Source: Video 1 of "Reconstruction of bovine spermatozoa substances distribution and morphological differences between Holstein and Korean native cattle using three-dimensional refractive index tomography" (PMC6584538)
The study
The authors use a commercial holotomography microscope (HT-1H, an off-axis Mach-Zehnder interferometer) to image unstained sperm from bulls, a boar breed and mice, and measure the shape and internal refractive index distribution of individual cells. Bull semen was frozen Holstein or Korean native cattle semen; sperm were separated by the Percoll method, washed and diluted in PBS, and a drop was placed on glass.

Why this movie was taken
It is one of six videos of live sperm recorded with the instrument. The authors class this one as normal bovine sperm, for comparison with videos of sperm they class as abnormal. The breed is not stated. There is no stain or fluorescent marker; the view is a single greyscale panel. The fine striped texture is probably interference fringes, but the paper does not say which display mode is shown. The file appears to be a screen recording: the recorder's toolbar is in the first frame, and the small central white cross appears to be an overlay. No clock, frame interval or scale bar is given.

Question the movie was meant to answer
How do live, unlabelled bovine sperm move, if at all, under this microscope?

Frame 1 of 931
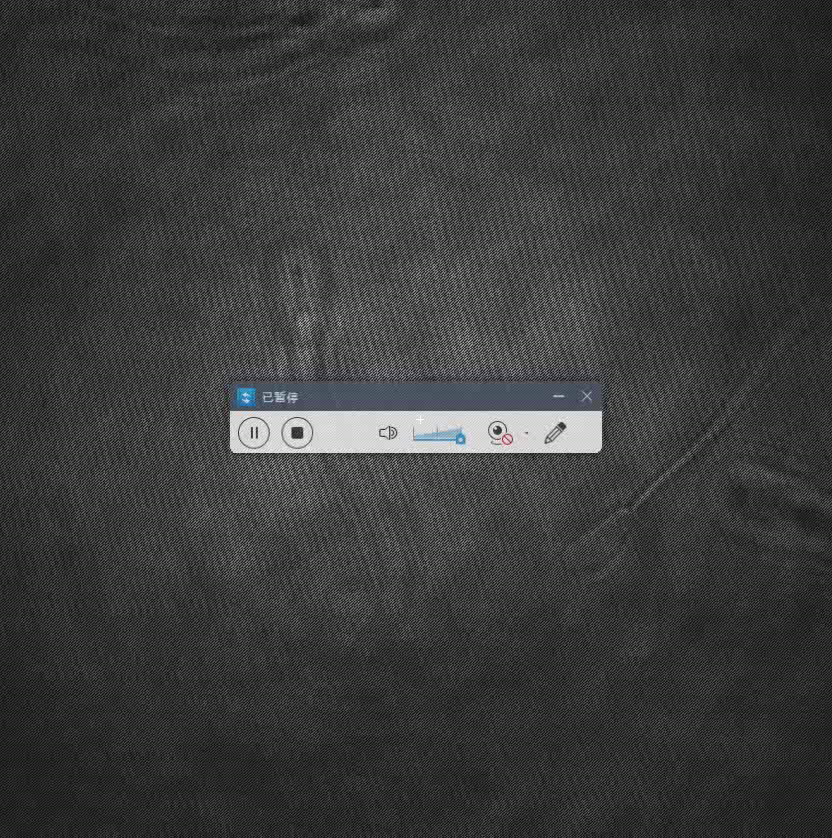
Bull sperm are stripped-down swimming cells. A flattened, paddle-shaped head carries tightly packed DNA under an acrosome, and a neck joins it to the flagellum. In the midpiece, mitochondria wrap around the flagellum's core. That core, the axoneme, is a 9+2 array of microtubules; dynein motors burn ATP to slide neighbouring doublets, and because the doublets are tethered, sliding becomes bending. Waves that travel toward the tail tip push the cell head-first, and sperm near glass often swim along it or stick by the head. These cells were probably frozen and thawed, which in other work damages membranes and leaves a fraction immotile. Without stain, contrast comes from how strongly dense cell parts delay light, so the movie can test whether these sperm beat, swim or lie still.

At the start, only a few cells lie in view. One slender, nearly straight filament is probably a flagellum, meeting a faint rounded outline that may be its head at a small junction that could be the neck. Blurred, ringed shapes near the edges are probably other sperm above or below focus. The straight tail could belong to a resting cell or one caught mid-beat; a single frame cannot show motility.

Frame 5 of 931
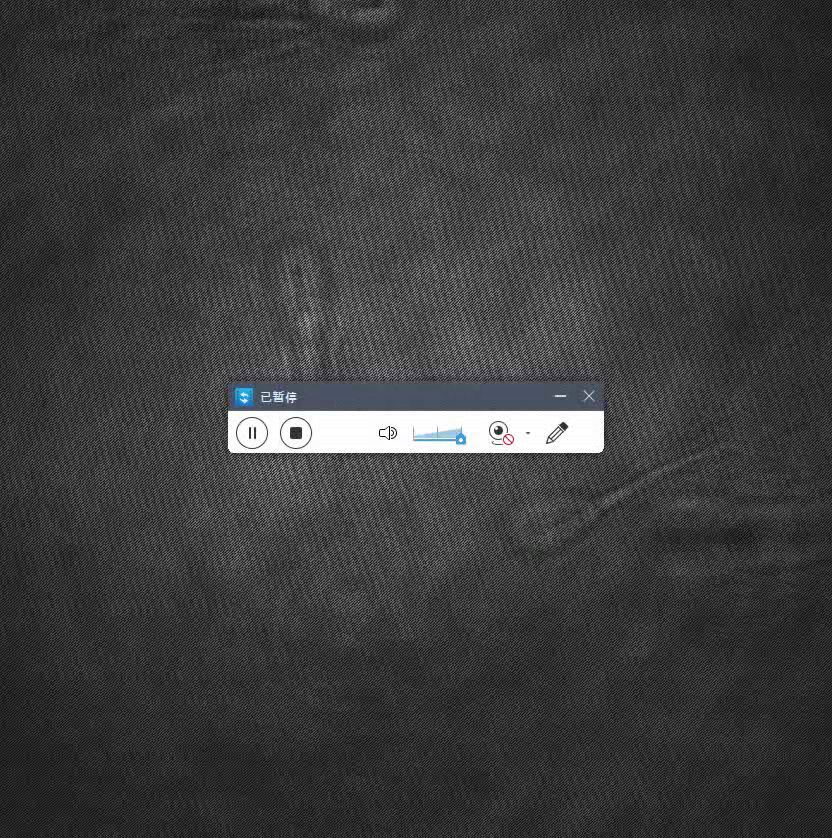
The sperm whose straight tail left motility undecided is alive and swimming: it advances head-first by roughly half a head length, while its flagellum swings to a new angle and bends slightly near the neck. That combination points to dynein-driven beating, since passive drift would not reshape the tail.

The cell also turns about its long axis. Its head goes from a faint, broad paddle to a narrow, high-contrast double line, then back to a broad paddle. A flattened head seen edge-on puts more dense material in the light path, so it stands out more sharply, though a focus shift may add to this. In other work, bull sperm roll as they swim because the beat is not confined to one plane; these views cannot separate a half turn from rocking back.

The blurred neighbour behind it also shifts and reorients, probably swimming out of focus. The upright blurred cell near the centre stays put, so it is probably stuck or immotile.

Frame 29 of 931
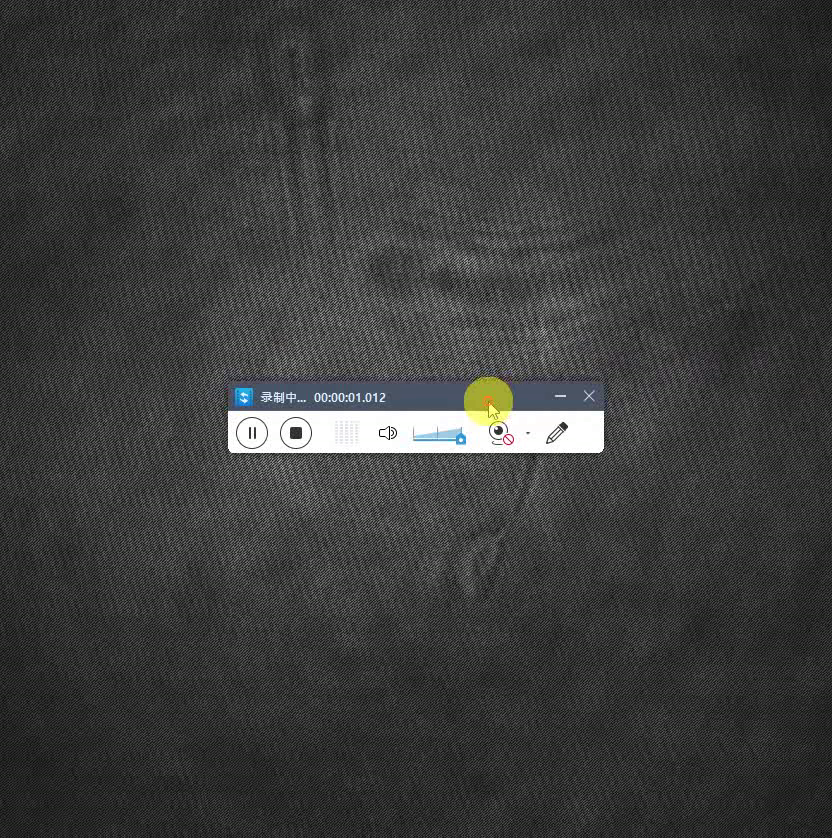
All three sperm still in view are actively beating. The upright cell I called probably stuck or immotile is alive: its flagellum curves, straightens and curves again, which needs working dynein motors. Its head shifts by two to three head lengths along a straight line, then holds its place while the tail keeps bending. That shift is probably the operator moving the stage, because the head is motionless before and after it and the neighbours are displaced the same way meanwhile.

Swimming stands out once the shared shift is subtracted. Measured against the upright cell, the blurred neighbour travels head-first toward that cell's tail by about four head lengths, its own tail arching to opposite sides, and the focused cell gains about two and a half. The recorder's clock advances only in half-second steps, and the one full step spans about 12 frames, so these distances take roughly a second. The focused cell's head swings through a wide angle about its neck, as expected when the head recoils against a large flagellar wave. Its head also alternates between thin edge-on and broader views, supporting continued turning about the long axis, though the sampling cannot separate full rotations from rocking.

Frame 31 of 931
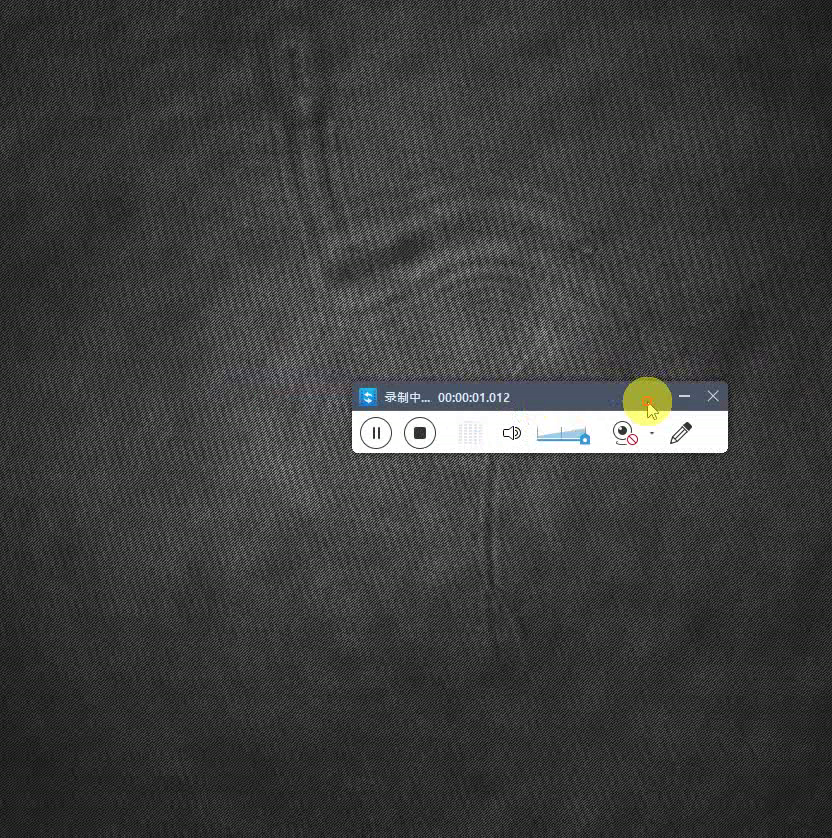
The two swimming sperm advance through large tail strokes while the upright cell stays anchored, which helps settle the earlier worry about shared drift. The upright cell's head holds its place as its flagellum goes from nearly straight to curved. Stage motion or bulk flow therefore cannot easily explain the others' progress here, and this cell is probably held by its head.

The focused sperm's neck moves forward by about one head length. Its head swings from one side of the swimming path to the other, and the visible part of its tail shifts sideways and straightens, consistent with the head recoiling against a flagellar wave. The blurred neighbour also moves head-first, its tail now strongly arched. Its head changes from a broad, diffuse shape to a narrow dark bar, probably turning edge-on, though a change in depth could contribute.

The recorder's clock reads the same in both frames, so it cannot give a beat rate; skipped beats are possible.

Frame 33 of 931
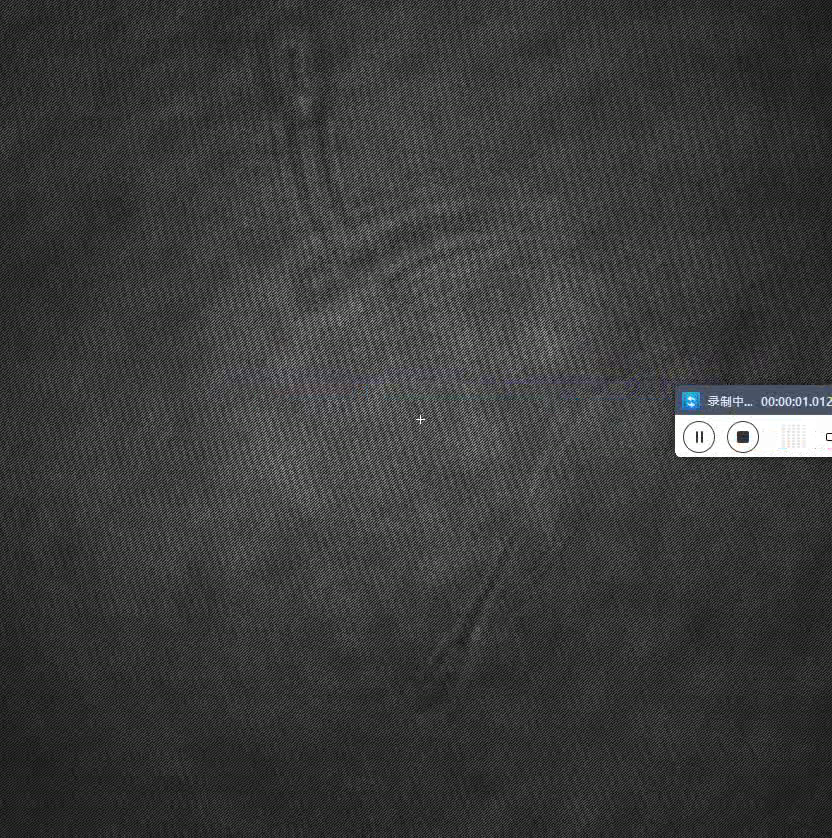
Both swimming sperm keep converting flagellar bending into forward progress, while the upright cell gains no ground. The upright cell's head stays in place and its tail changes only slightly, so it again serves as a fixed reference and is probably tethered by its head.

The focused sperm's neck advances by about one head length. Its visible tail swings from nearly in line with the upright cell to a steep slant, and its head crosses to the other side. This reversal fits the head recoiling as dynein activity shifts between opposite sides of the axoneme, though the switching itself is not visible.

The blurred neighbour moves head-first by roughly half a head length as its strong tail arch opens into a shallow curve. Its head goes from a dark bar back to a broad, faint shape, supporting rolling or rocking, with changing depth still possible.

The recorder's clock refreshes only about every 12 frames, too coarsely to time one stroke. Bull sperm heads cross their path about 19 times a second in other work (PMC4667638), so whole beats can pass between these views.

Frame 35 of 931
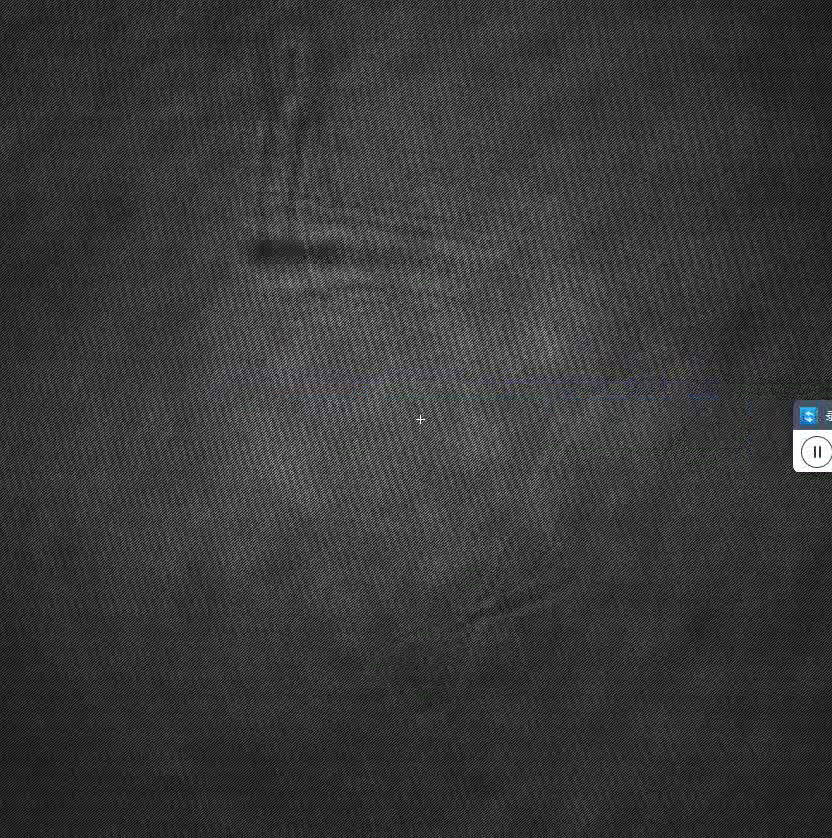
All three flagella keep beating, but this phase of the stroke yields unequal progress. The focused sperm's visible tail swings from a steep to a much shallower slant while its neck gains little clear ground, and its head goes from narrow, sharp lines to a faint, broad paddle. Much of the motion here is therefore side-to-side swing and turning; in other sperm, forward speed also varies within each beat.

The blurred neighbour advances by about half a head length as its arched tail nearly straightens. Its head is a dark bar again, having been broad one view earlier. This repeated return argues against steady drift in depth and favours rolling or rocking, though up-and-down movement could contribute.

The upright cell's tail swings to the other side and straightens, its neck shifts slightly and its head stays put, as expected if the cell pivots on a head attachment. The neighbour now crosses beside this tail, so its flow may add to the swing. The recorder's clock is now out of view, so beat rate remains unknown.

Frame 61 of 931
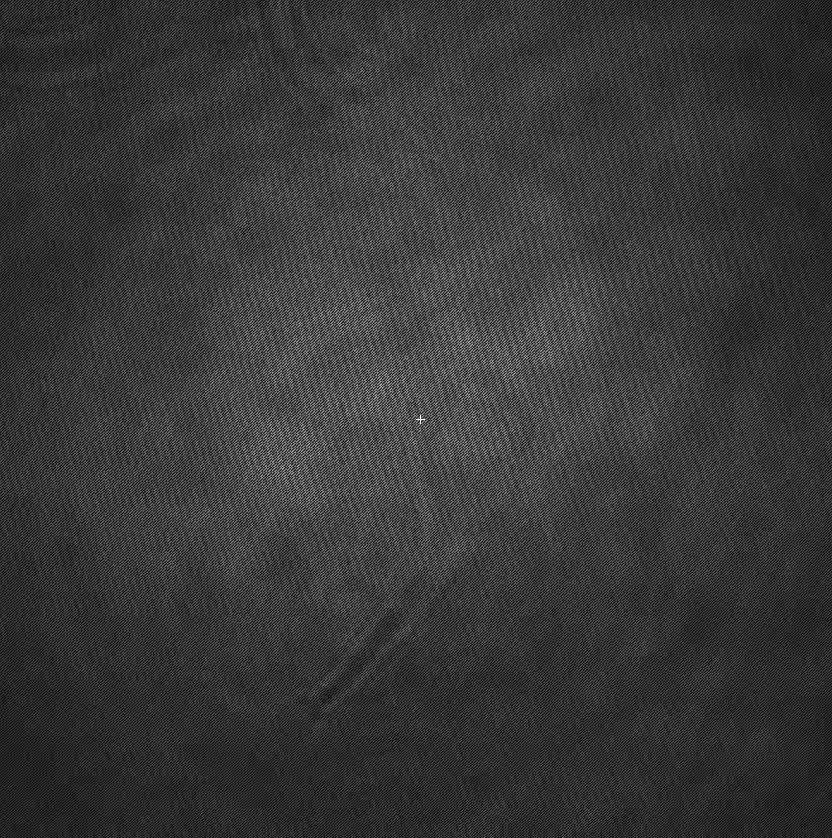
The focused sperm and the blurred neighbour keep swimming head-first, and the neighbour now leaves the field. It clears the upright cell's tail without stopping, its head returning to a dark bar while its tail makes a deep bend, so the crossing neither tethers it nor stalls its beat.

The focused sperm first advances toward the edge of the view, reversing its visible tail bend. It then seems to retreat, but the upright cell and neighbour shift the same way by a similar amount. This is probably the operator moving the stage, not backward swimming; against the upright cell, the focused sperm still makes net progress. The upright cell kept its head in place before that shift, so it is probably still attached.

In the focused sperm, a thick, straight front segment meets a thinner, curved tail. The thick part is probably the midpiece, which is stiffer than the distal flagellum in other work, though an edge-on head could look similar.

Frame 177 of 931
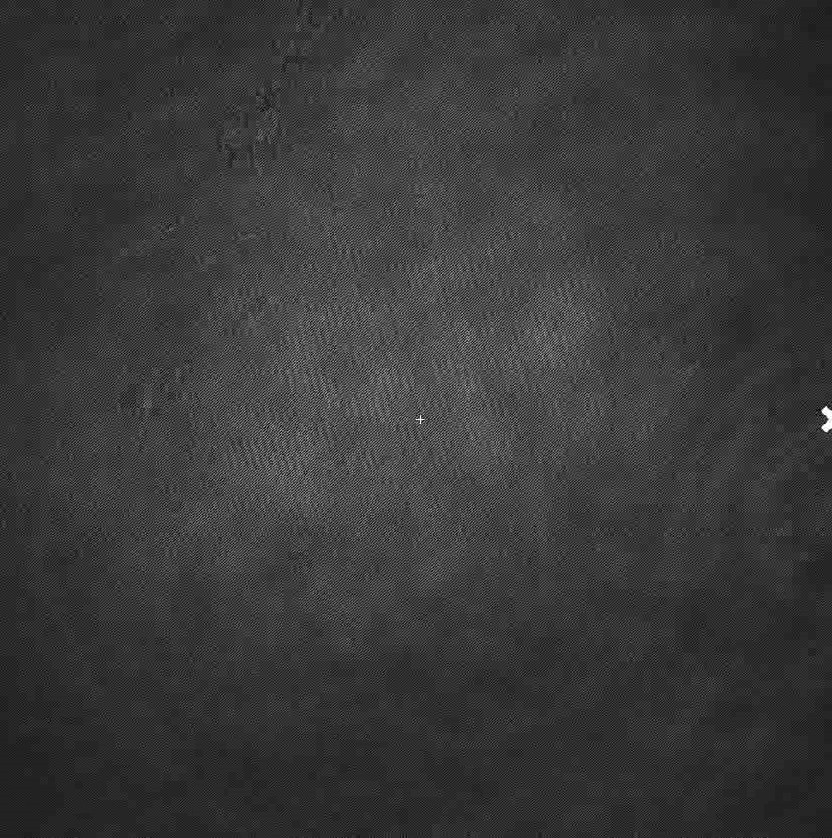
The focused sperm keeps beating until it swims out of view, and the operator then appears to search for a cell to follow. At first its whole flagellum bends into a deep arc behind the head, which swings to either side of the path and alternates between a broad and a narrow, high-contrast view. Such reshaping needs working dynein motors. The cell reaches the edge still advancing head-first, so its loss is a departure, not an arrest.

A narrow head, probably the same cell's seen edge-on, is then carried along that edge and disappears. A dense, elongated body sweeps straight across the field, and large concentric rings from something out of focus later shift with it, first back and then sideways. Each run follows one of two perpendicular lines with full stops between, and the dense body keeps its orientation and shows no tail. That is how a stage moves, so neither object need be swimming; the dense body could be debris or a dead sperm's head. The upright, probably head-attached cell was probably lost the same way.

By the end a sperm enters from the edge, its head swinging from a steep to an oblique angle as it advances. It may be the same swimmer brought back into view, but the gap prevents certainty.

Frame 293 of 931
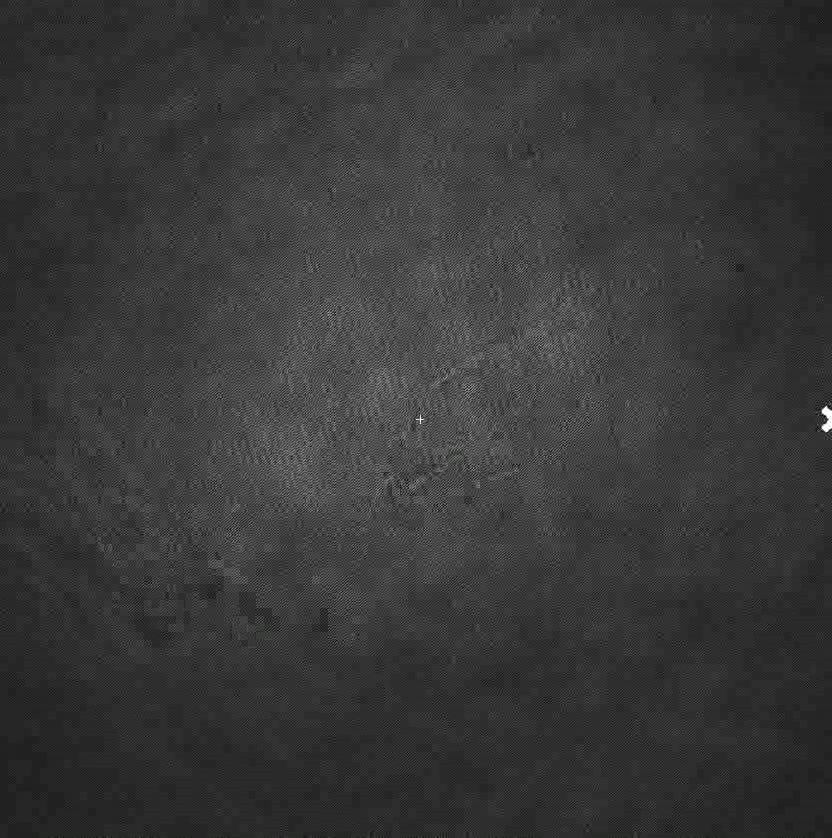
One focused sperm can probably be followed through this whole interval, kept near the centre because the stage is moved to follow it. Between closely spaced views its head swings to either side of the direction of travel and switches between a broad paddle and a bright or dark streak, the signs of head recoil and of rolling or rocking. Its flagellum passes through a deep arc, then S-curves, then a nearly straight front section. Opposite bends along one tail are what a travelling wave produces, with dynein sliding favoured on opposite sides of the axoneme at different positions, though the wave's passage is too fast for these views.

A small round body with a bright centre gives a reference. It lies still, then slides in a straight line while the sperm is carried the same way but less far. Against that body the sperm gains about two and a half head lengths in roughly 20 frames, so it is still propelling itself.

A second, out-of-focus sperm crosses head-first in nearly the opposite direction, its curved tail trailing, and leaves. Another blurred cell enters near the end. Opposite headings cannot come from one shared drift, so these cells must be swimming independently.

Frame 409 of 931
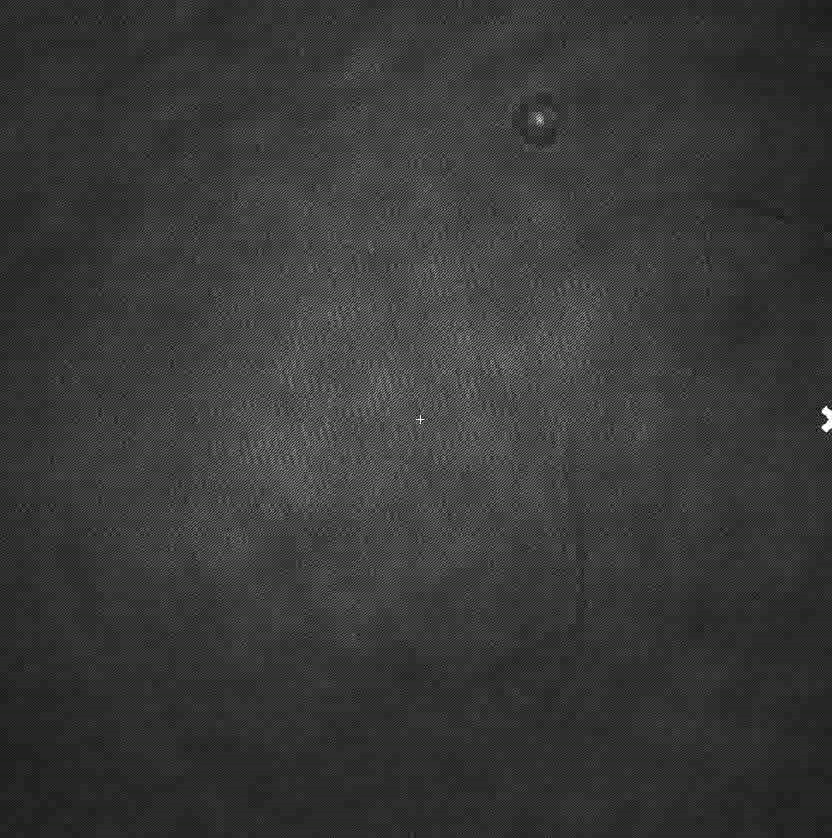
The followed sperm keeps beating near the centre while two other sperm cross the field on their own headings. The blurred sperm that had just entered travels head-first to the opposite edge, its streaked tail trailing. It passes over the focused cell's tail without stopping either of them, and the two gain ground in opposing directions, which no shared drift can explain.

Later an in-focus sperm with a narrow, edge-on head crosses the whole field head-first. While a small round body lies still, this head advances about one and a half head lengths in four frames; over 14 frames it gains about three and a half against that body. It swims faster than the followed cell, and its head swings from side to side on the way, as recoil from the beat would produce.

The followed cell gains about one and a half head lengths in 12 frames against the same body. Its front section is nearly straight at one point; soon afterwards its whole length shows, with a broad paddle head and a deeply arched tail.

The round body has no tail. It moves along one line, stops, then moves off at a right angle, so the stage probably carries it; it could be debris or a detached cytoplasmic droplet.

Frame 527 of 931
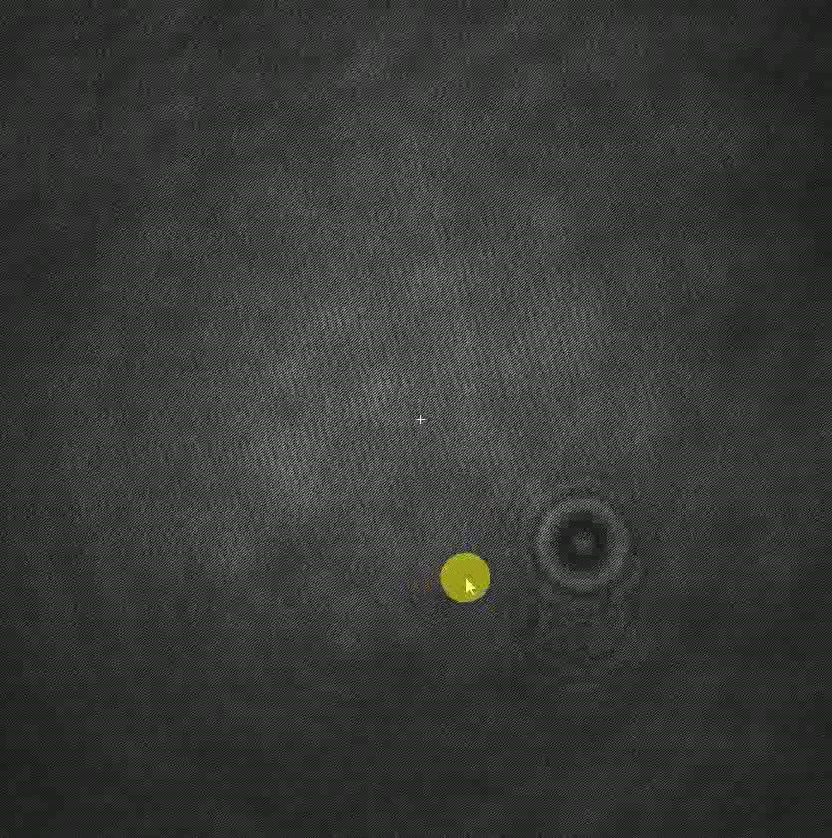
The followed sperm keeps swimming head-first, held in view by repeated stage moves. Its head alternates between a narrow, dense streak and a fainter, broader outline as it swings to either side of its path. Its tail passes through a straight front section, an S-shaped arc and finally a strong hook behind a clear paddle head. Because these shapes succeed one another in a cell that can be followed, they show active dynein-driven bending, though the beat is too fast for these views to time.

One round body leaves at the start and a different one soon enters at the opposite edge. Against this second body, which is nearly still at first, the sperm gains about one and a half head lengths in 12 frames. The body then runs in a straight line, pauses and runs on along the same line, as stage motion would carry it; the sperm is carried that way too but keeps gaining ground.

Near the end the sperm is carried back toward the edge and lost while a ringed, out-of-focus body sweeps in from the opposite side and stops. The sperm's loss therefore says nothing against its motility. The ringed body shows no tail, and the fainter rings beside it only mark where it had just been, so it need not be a sperm.

